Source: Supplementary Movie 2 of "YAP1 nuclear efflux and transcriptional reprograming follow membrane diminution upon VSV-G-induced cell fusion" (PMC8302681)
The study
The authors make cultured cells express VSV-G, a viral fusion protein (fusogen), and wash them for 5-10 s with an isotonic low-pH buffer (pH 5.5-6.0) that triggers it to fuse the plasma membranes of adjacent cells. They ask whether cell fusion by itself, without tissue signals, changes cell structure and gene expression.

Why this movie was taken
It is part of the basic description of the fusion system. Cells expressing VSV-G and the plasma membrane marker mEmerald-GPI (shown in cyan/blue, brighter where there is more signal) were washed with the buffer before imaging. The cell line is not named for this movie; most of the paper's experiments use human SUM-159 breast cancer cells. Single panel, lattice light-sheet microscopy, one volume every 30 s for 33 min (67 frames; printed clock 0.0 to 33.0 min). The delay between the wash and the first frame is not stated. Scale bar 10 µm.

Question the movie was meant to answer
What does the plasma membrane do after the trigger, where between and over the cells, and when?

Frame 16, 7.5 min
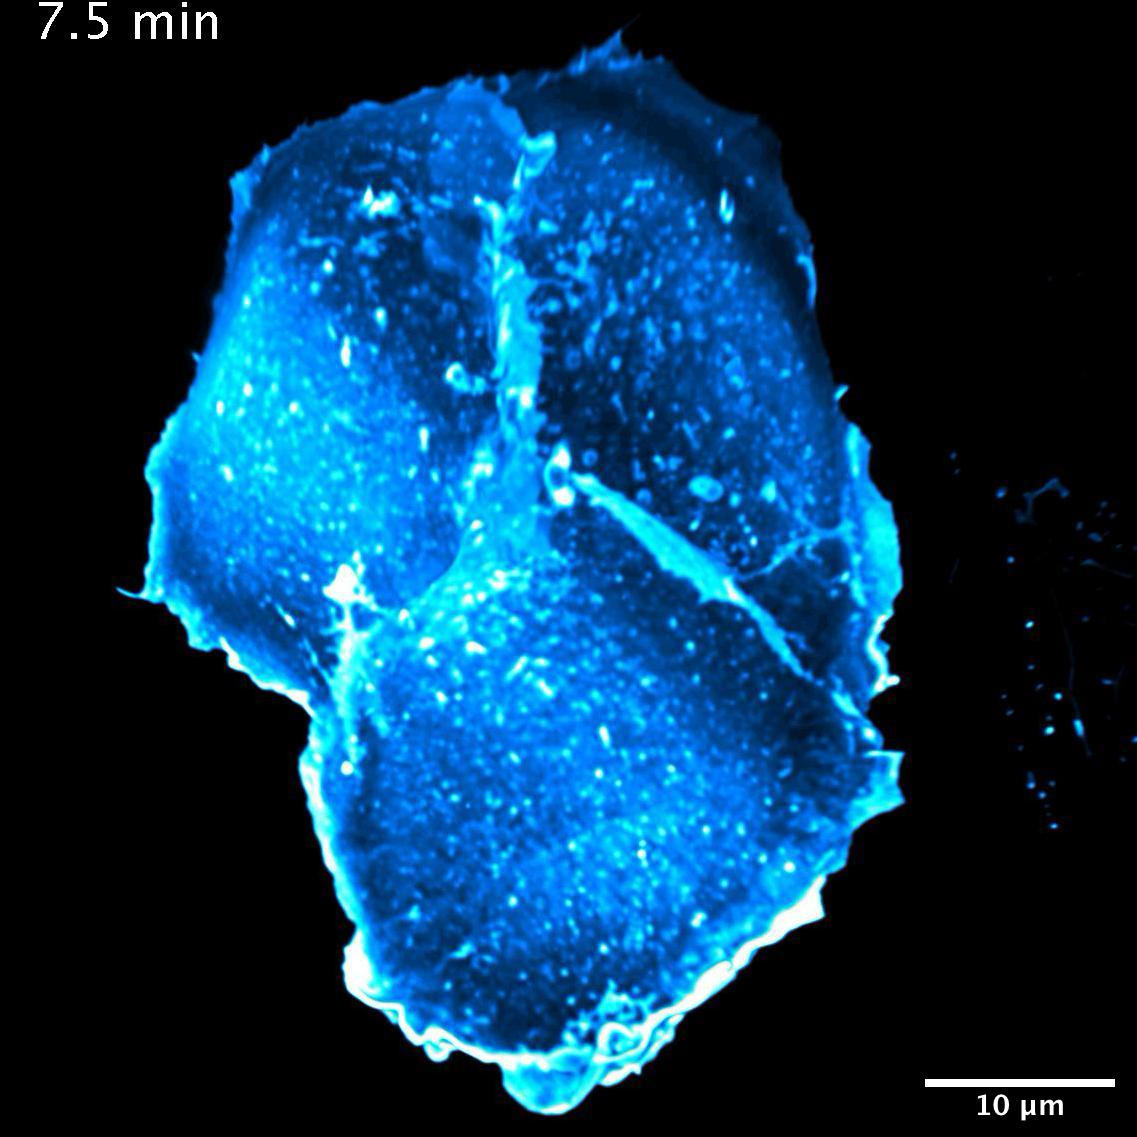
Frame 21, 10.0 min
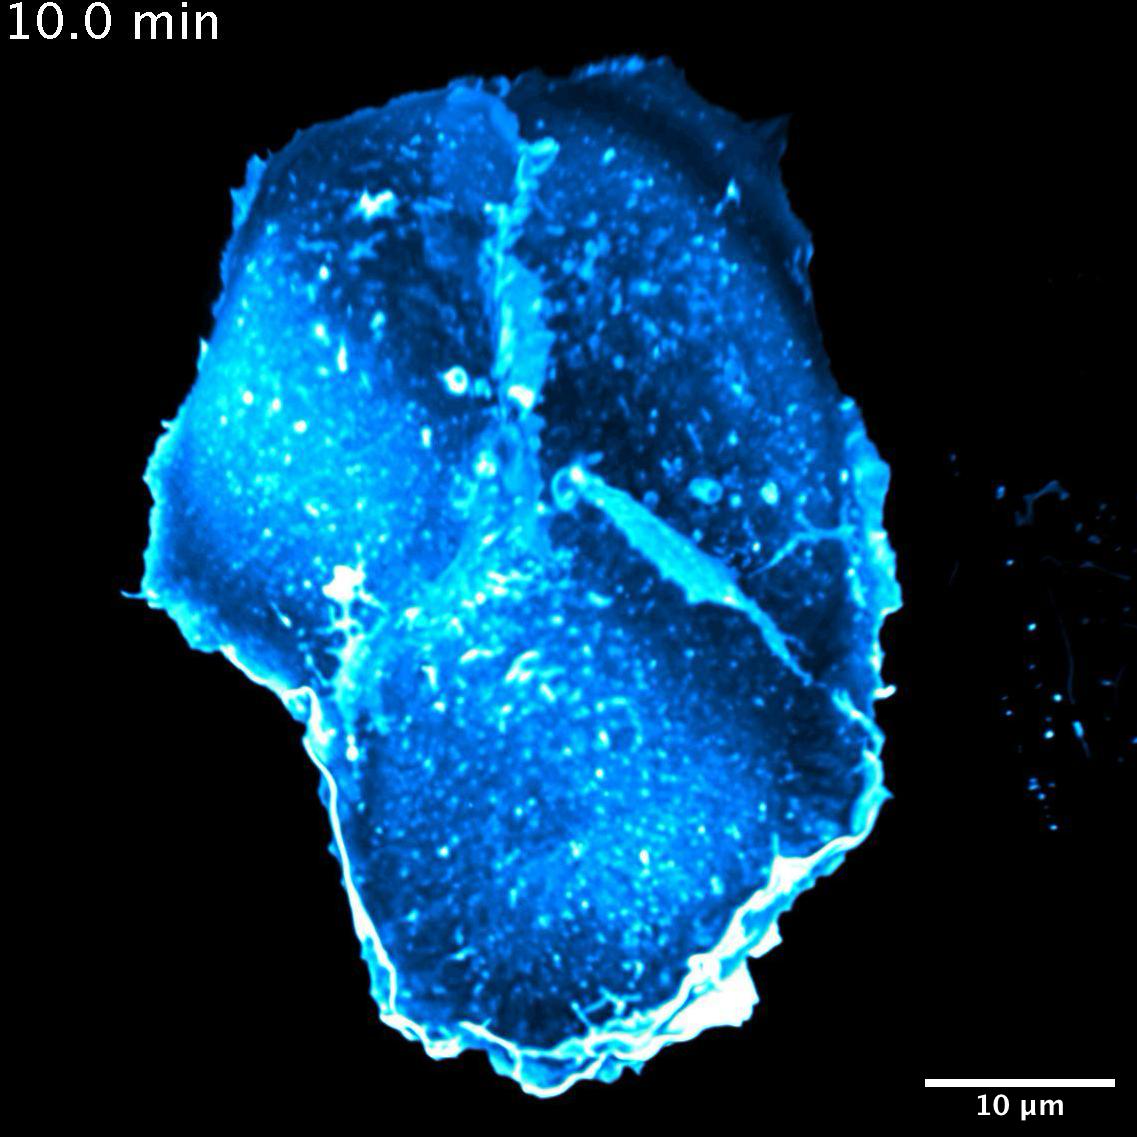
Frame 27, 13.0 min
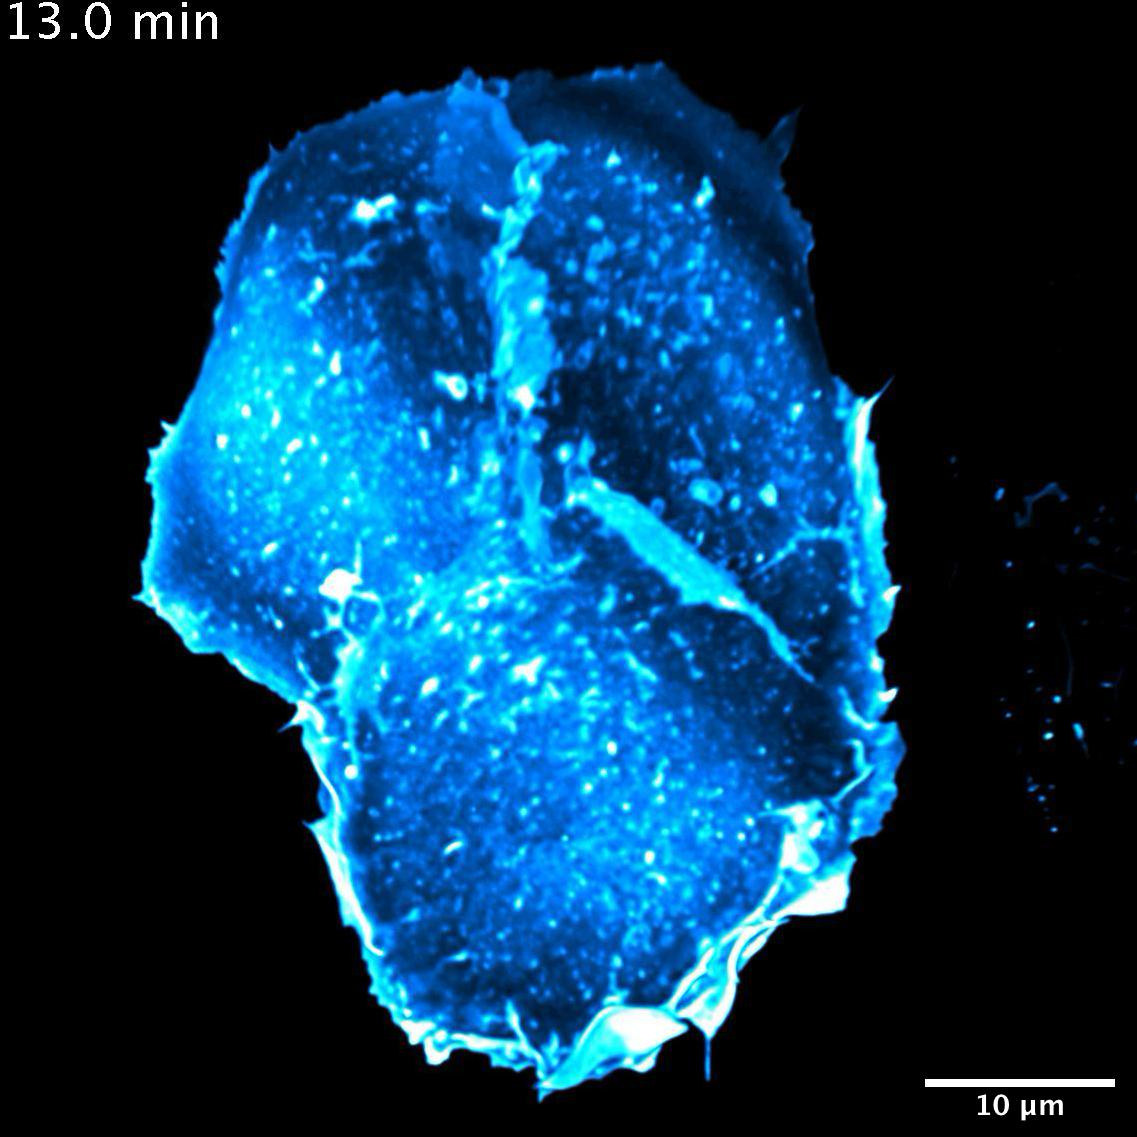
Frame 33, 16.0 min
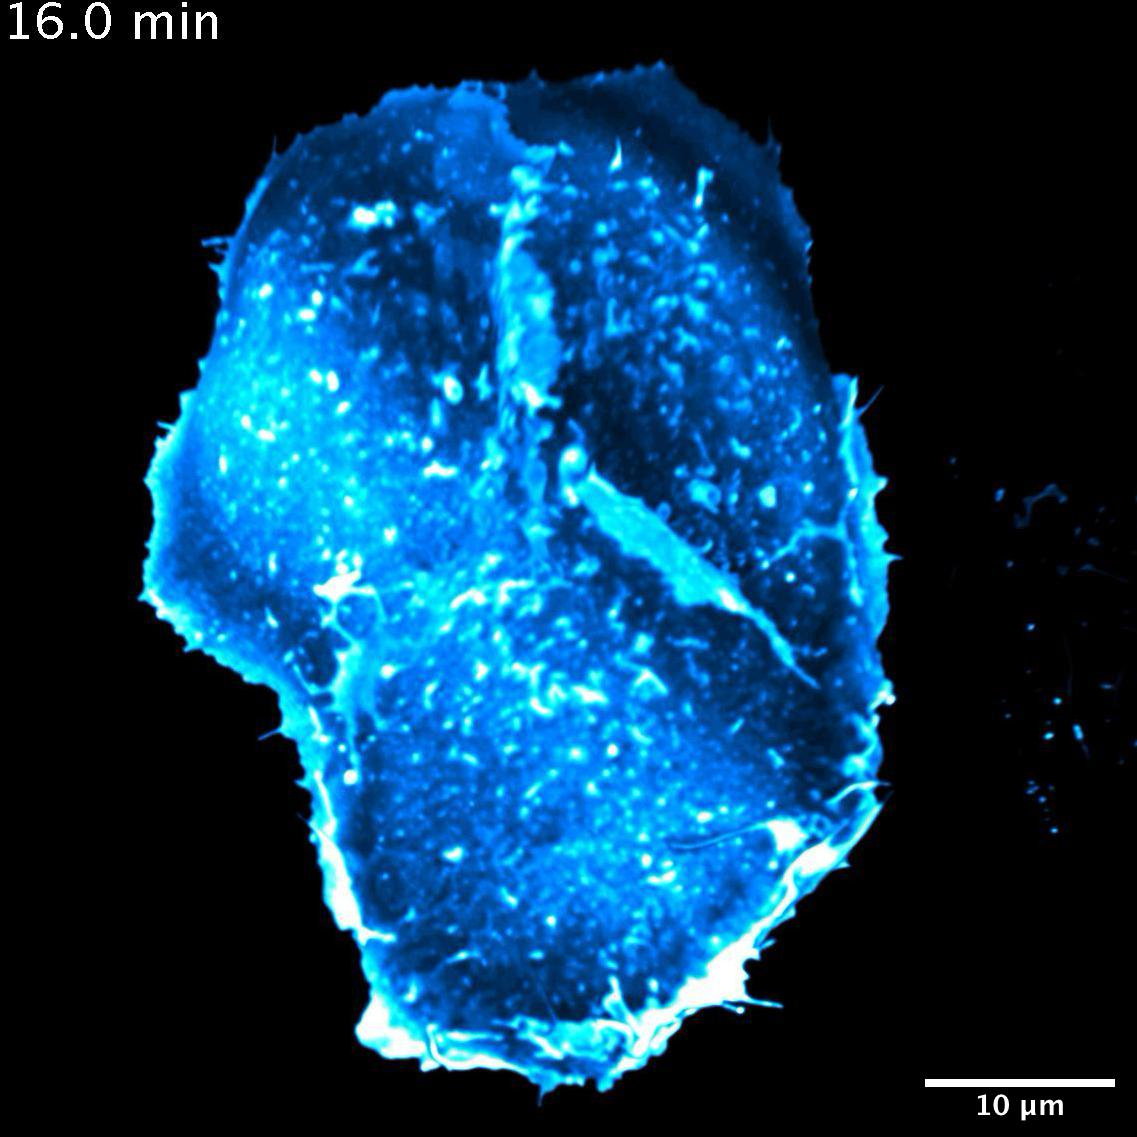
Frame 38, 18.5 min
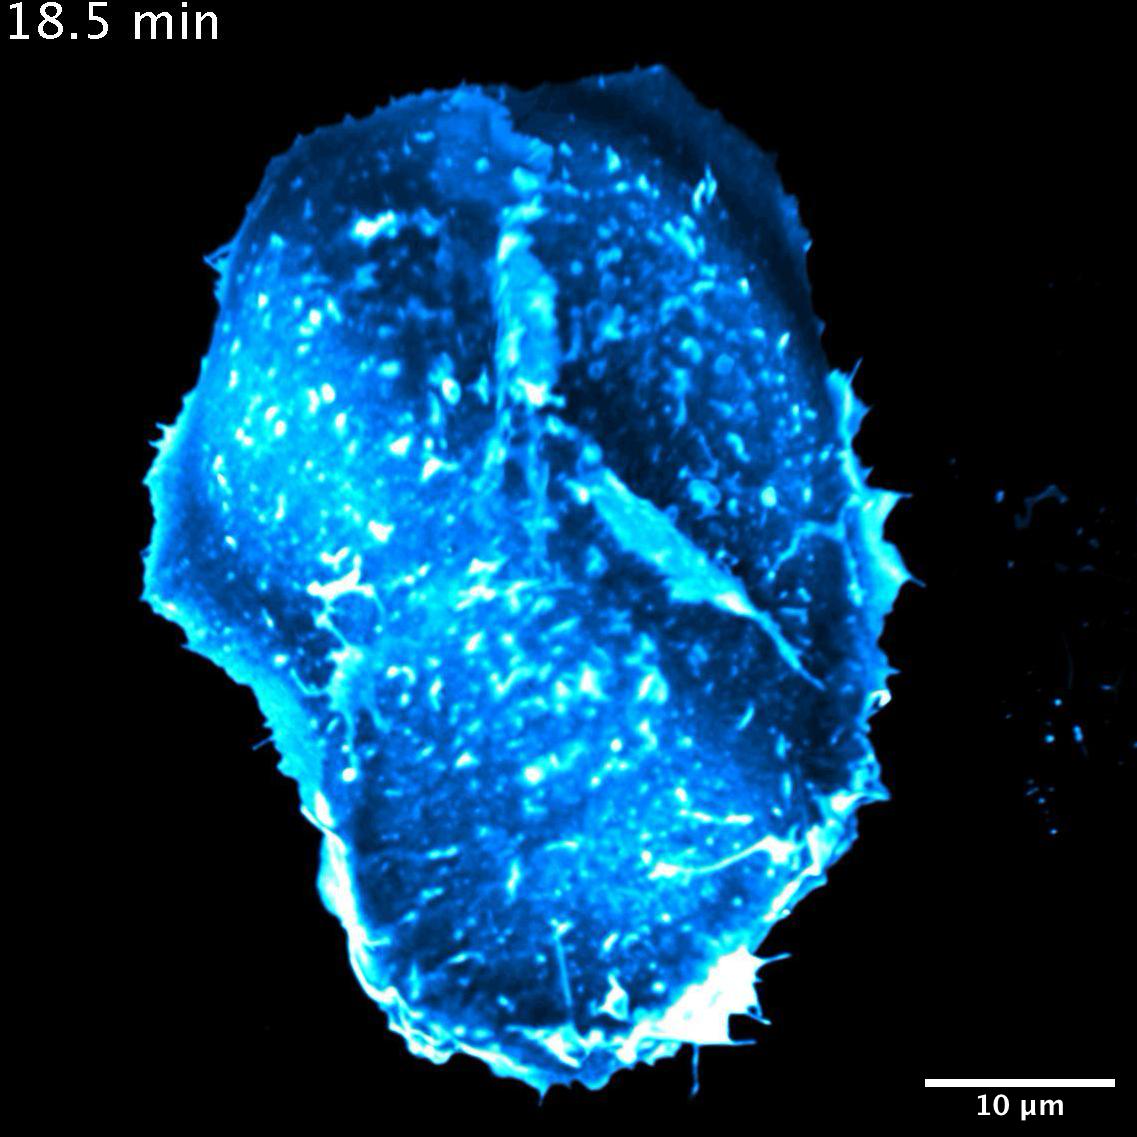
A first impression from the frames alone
A contact frees itself at both ends and leaves an isolated island of septum. Seen: the band loses a clear link at its inner end by about 7.5 min and its outer strand stops short of the margin from about 8.5-9 min. It stays a sharply outlined strip for over 20 min, while the left-lower line vanishes within minutes. Its inner tip repeatedly forms small loops or beads (about 5, 16, 20-21 and 33 min). Established: fusing yeast vacuoles can open around the rim of a contact and strand a sheet of boundary membrane inside. Inference: this contact may also have opened around its rim, so the strip could be a nearly detached double-membrane sheet in a shared cytoplasm, with loops curling from its free edge. That would be a different route from the single widening pore proposed for the left-lower contact.

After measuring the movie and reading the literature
A cell boundary strip outlasts cell fusion
In one group of three cells made to fuse, one old boundary parted near the outer margin and stayed as a strip for over 20 minutes; whether it hangs from the cell roof, is a leaning wall or floats free was not seen.

The test this finding needs, sections through the strip showing whether it joins roof or floor, cannot be run on the published files. Everything below about attachment is inference, and the case is one contact in one group of three cells.

When VSV-G fuses cells, the two membranes between them must be removed. The first reader saw one boundary become a strip apparently free at both ends, and proposed that it had opened around its rim and been stranded as an island.

The strip and its persistence to 33 min are real, and the movie is drift-free. Its outer strand thins near 20.5 um along the contact, from a relative contrast of 0.77 to 0.26 by 7.5 min, and the break is plain by eye at 8.5 min. But the clearly dim stretch is under 0.5 um and is partly refilled later. The inner end is not shown to be free: signal bridges it for most of the movie and reaches background only near 28-30 min. The loops there begin as a bead in frame 1, so they do not mark a newly freed edge.

The island reading is therefore not supported. A view from above cannot show attachment to roof or floor. The shape hints at attachment along one side: to 15 min the lower-cell edge moves about 1.5 um and the opposite edge about 0.3 um. The vertical contact looks alike, so a strip persists at two of three contacts here.

Movie 3 shows one thing such a strip could be. In one of its two sections a wall parts from the floor at 8.5-9 min, then hangs from the roof, shortening to 33 min. This matches the paper's account of opening near the coverslip and spreading upward in all four experiments, and Fig. 1d prints such a stub. I infer, at about 60%, that the oblique strip is a similar roof-hung flap.

Several results count against that. The strip goes on widening while the flap in Movie 3 shortens, and its steady edge moves later. I could not place the section on Movie 2, and the search missed the known section's position, so its failure tells nothing. The other section appeared to open, rejoin and open again. A leaning, still unfused wall stays a serious rival because no dye shows continuity; a detached sheet is unlikely but not excluded.

What is left is small: in this one group, two boundaries were still visible as strips at 33 min, which the paper prints without comment and which qualifies its statement that one outline remained. The cause is untested.

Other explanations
1. Unfused or largely intact wall that leans, with thin ends, about 25%. For: a leaning wall also broadens in projection with one edge steady, fits the continued widening, and no dye shows continuity. Against: the visible outer break by 8.5 min. Not excluded.
2. Opening around the rim with a nearly detached sheet (the reader's reading), about 8%. For: outer gap, sharp outline. Against: early steadiness of one edge; inner end still bridged for most of the movie; gap under 0.5 um by measurement. Roof and floor attachment untested.
3. Fold or ridge on a merged roof, about 7%, mainly late, when a seam brightens along the upper-right edge (from about 25 min).
4. Drift or bleaching: excluded for the outer gap; band intensity rises from 514 to 722. Display range is partly saturated, and gap-filling by nearby protrusions was not separated.

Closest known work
Nearest, opened: PMC8302681 (source; text passages, Fig. 1, Movies 2, 3, 4, 6). Same: opening at the coverslip spreading upward, and a pictured hanging stub. Left over: the outer break and over 20 min persistence of this strip, in one cell group.
PMC10507024 (opened in passages): SARS-CoV-2 spike fusion by 4D confocal; small pore, widening to a gap, complete fusion; no persistent strip in the passages read.
PMC2646142 (abstract opening only): reovirus FAST proteins and pore expansion.
PMC4929563 and PMC3577674 (abstract openings only): yeast vacuole fusion; they do not test the vertex-ring analogy. That analogy, and restriction of pore expansion by actin (Chen et al. 2008, listed in the peer review file), are leads not read.

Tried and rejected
Placing Movie 3's lower section on Movie 2 by roof texture, change over time, a waving filopodium, and chord length with margin stability: candidates disagreed and the positive control failed on position, so no location is claimed and the null result is not used as evidence. A by-eye filopodium match to the upper-right cell was not supported by the scored search. A contrast kymograph and a thresholded area were dominated by margins, beads and the junction, and were dropped. Searches for boundary remnants after cell fusion found no closer paper; keyword search of titles and abstracts is a weak test of absence.

